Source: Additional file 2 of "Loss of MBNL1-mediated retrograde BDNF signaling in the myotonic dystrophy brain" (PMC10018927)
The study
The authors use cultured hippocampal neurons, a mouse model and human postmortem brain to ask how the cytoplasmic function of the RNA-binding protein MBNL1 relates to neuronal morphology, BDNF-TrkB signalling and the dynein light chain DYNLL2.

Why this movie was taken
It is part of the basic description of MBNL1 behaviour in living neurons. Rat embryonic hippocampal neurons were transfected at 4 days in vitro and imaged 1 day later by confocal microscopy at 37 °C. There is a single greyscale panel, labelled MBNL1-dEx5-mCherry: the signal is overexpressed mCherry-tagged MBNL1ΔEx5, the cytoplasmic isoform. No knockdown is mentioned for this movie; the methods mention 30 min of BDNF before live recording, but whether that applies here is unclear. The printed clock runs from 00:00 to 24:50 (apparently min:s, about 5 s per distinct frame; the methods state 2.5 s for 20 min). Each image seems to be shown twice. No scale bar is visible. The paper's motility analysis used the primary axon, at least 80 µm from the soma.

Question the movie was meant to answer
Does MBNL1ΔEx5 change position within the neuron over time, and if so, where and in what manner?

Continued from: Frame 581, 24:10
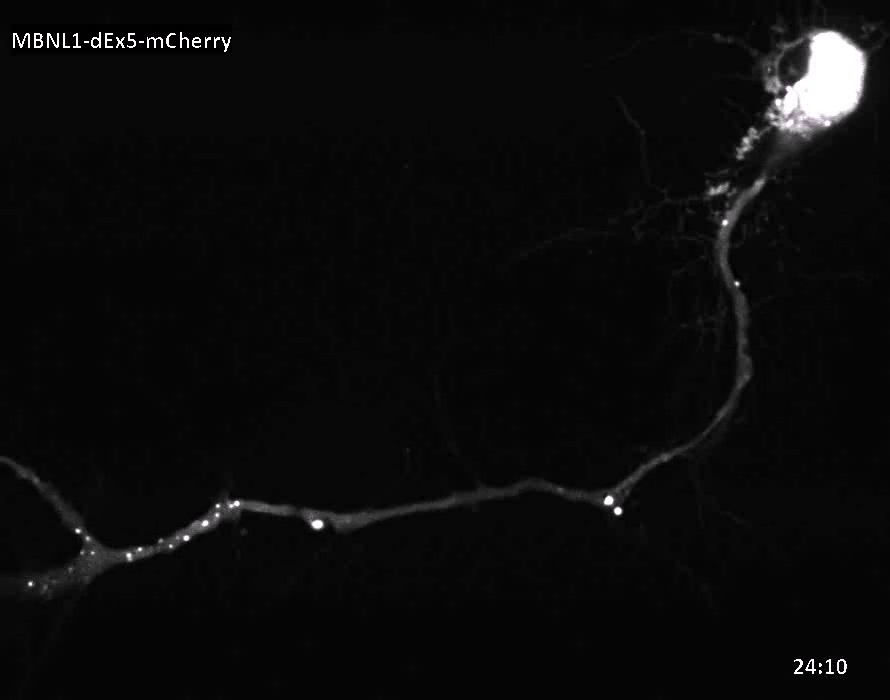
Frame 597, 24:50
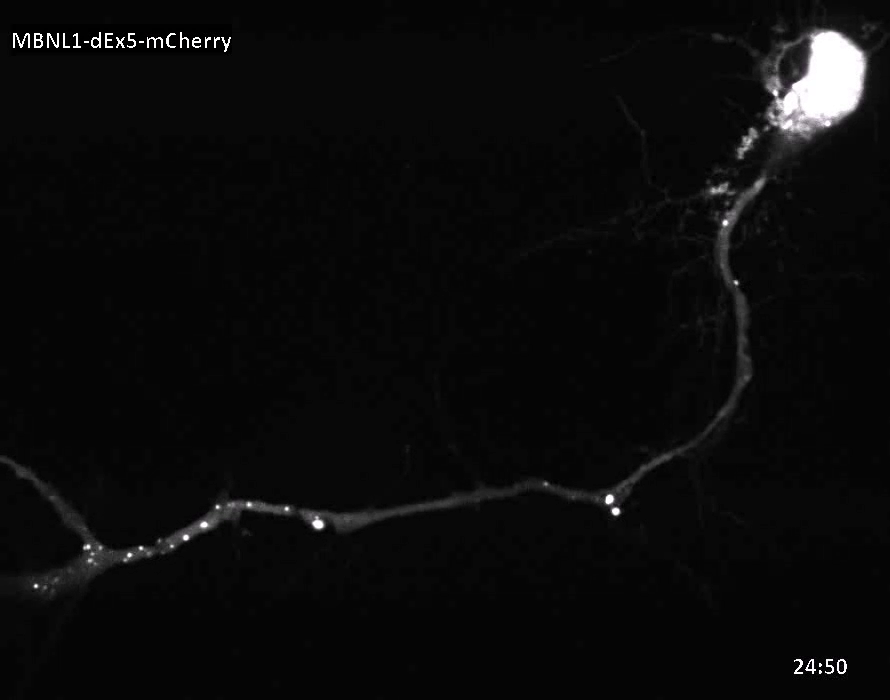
The neuron ends the recording by sending small MBNL1ΔEx5 puncta from the bend back toward the soma. Until 24:10 they lay grouped at the bend; they then string out along the shaft, with the leading ones covering most of the way to the large punctum by about 24:40. By 24:50 a small punctum sits against the large one, perhaps a leader arriving or one that visits it repeatedly, while another slips back toward the bend. Probably dynein drives this departure, and the bend acts as a reversible stopping place.

The daughter-branch punctum stays at the branch mouth until about 24:30, then moves into the junction and joins others there. A faint punctum beyond the side branch shifts outward, whereas the two proximal puncta barely move.

Over the whole movie, then, MBNL1ΔEx5 does change position: small puncta make bidirectional, stop-and-go runs. The longest runs cross the proximal shaft and the stretch between the side branch and the bend, while most of the crowded puncta beyond the bend shuttle over short distances. They move beside a soluble haze, a fixed pair and a large, loosely tethered punctum that grew. Motors fit this best, but whether these puncta carry RNA remains untested here.

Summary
This neuron holds MBNL1ΔEx5 in three apparent forms: a soluble haze along the process, small mobile puncta, and large, nearly stationary puncta. The soma, where most protein is probably made, has by far the strongest signal. Small puncta move in both directions with pauses and reversals, as expected of cargo switching between kinesin and dynein, though neither motor is visible.

The first proximal punctum ran outward by 02:45 and back, meeting a newcomer that had arrived from the soma side at 02:10; one of the two returned toward the soma by about 05:50. The other moved outward from about 07:30 to 12:30, crept and then ran back until 15:40, ran outward again by 16:10 and afterwards mostly jittered. Around 18:20 a bright punctum appeared at the start of the shaft; it ran outward by 19:20, oscillated, and parked from 22:40. Between the side branch and the large punctum, small puncta repeatedly ran both ways. Beyond the bend, puncta gathered, separated and reversed throughout, and several left toward the soma shortly before 24:50. The side-branch pair stayed put from start to end, while the large punctum jittered, made one brief somaward shift near 13:50, and gained signal. Neighbouring puncta moved independently, which argues against drift or bulk flow.

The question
Yes, MBNL1ΔEx5 changes position, but this movie answers the question only partly. The clearest evidence is the proximal puncta (01:15 to 05:50 and 07:30 to 16:10), the somaward run from the large punctum toward the side branch (08:20 to 10:05), the newly loaded punctum (18:20 to 22:40) and the somaward departure from the bend (24:10 to 24:50). Movement is bidirectional and stop-and-go. Long runs occur in the proximal shaft and between the side branch and the bend; beyond the bend most shifts are short. This agrees with mouse cortical neurons, where granules of MBNL1 isoforms lacking exon 5 move both ways at about 1 µm/s without a preferred direction, and where MBNL1 associates with the kinesins Kif1bα and Kif1c (PMC10256740). Without a scale bar, speeds here cannot be compared, and many distal puncta could not be followed individually. One overexpressing cell cannot show that motors drive the movement, that the puncta carry RNA, or that endogenous MBNL1 behaves likewise. The process's axonal identity is also unproven.

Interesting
1. Small puncta are several times denser beyond the bend than in the proximal shaft, at 00:00 and still at 24:50. Distal capture or local assembly could explain this. I am confident of the pattern, not the cause. Photoconverting puncta in the soma or distally would show their source.

2. The side-branch pair stays fixed while small puncta move past it or leave its side. The large punctum's signal nearly doubled between about 06:30 and 15:00, while the outer member of the pair did not gain, so it may capture small puncta; a rise into focus is the main alternative. Either could be an anchored store, an aggregate or a lysosome. MBNL1's unstructured tail allows membrane anchoring, shown mainly in myoblasts (PMC10256740), but large stationary bodies also occur in the paper's DYNLL2-mCherry control neuron, so they need not be specific to MBNL1, and mCherry resists lysosomal acid (PMC3931630). FRAP, LysoTracker and RNA labelling, at near-endogenous expression, would distinguish these.

3. The soma's dark oval space keeps its shape throughout, while granular cytoplasm and bright bodies near it rearrange. The space could be a vacuole, a gap framed by a neurite, or the nucleus excluding this isoform; the rearrangement could be overexpression stress or lysosomal activity. I am unsure. Nuclear, membrane and lysosome markers, with an mCherry-only control, would test it.

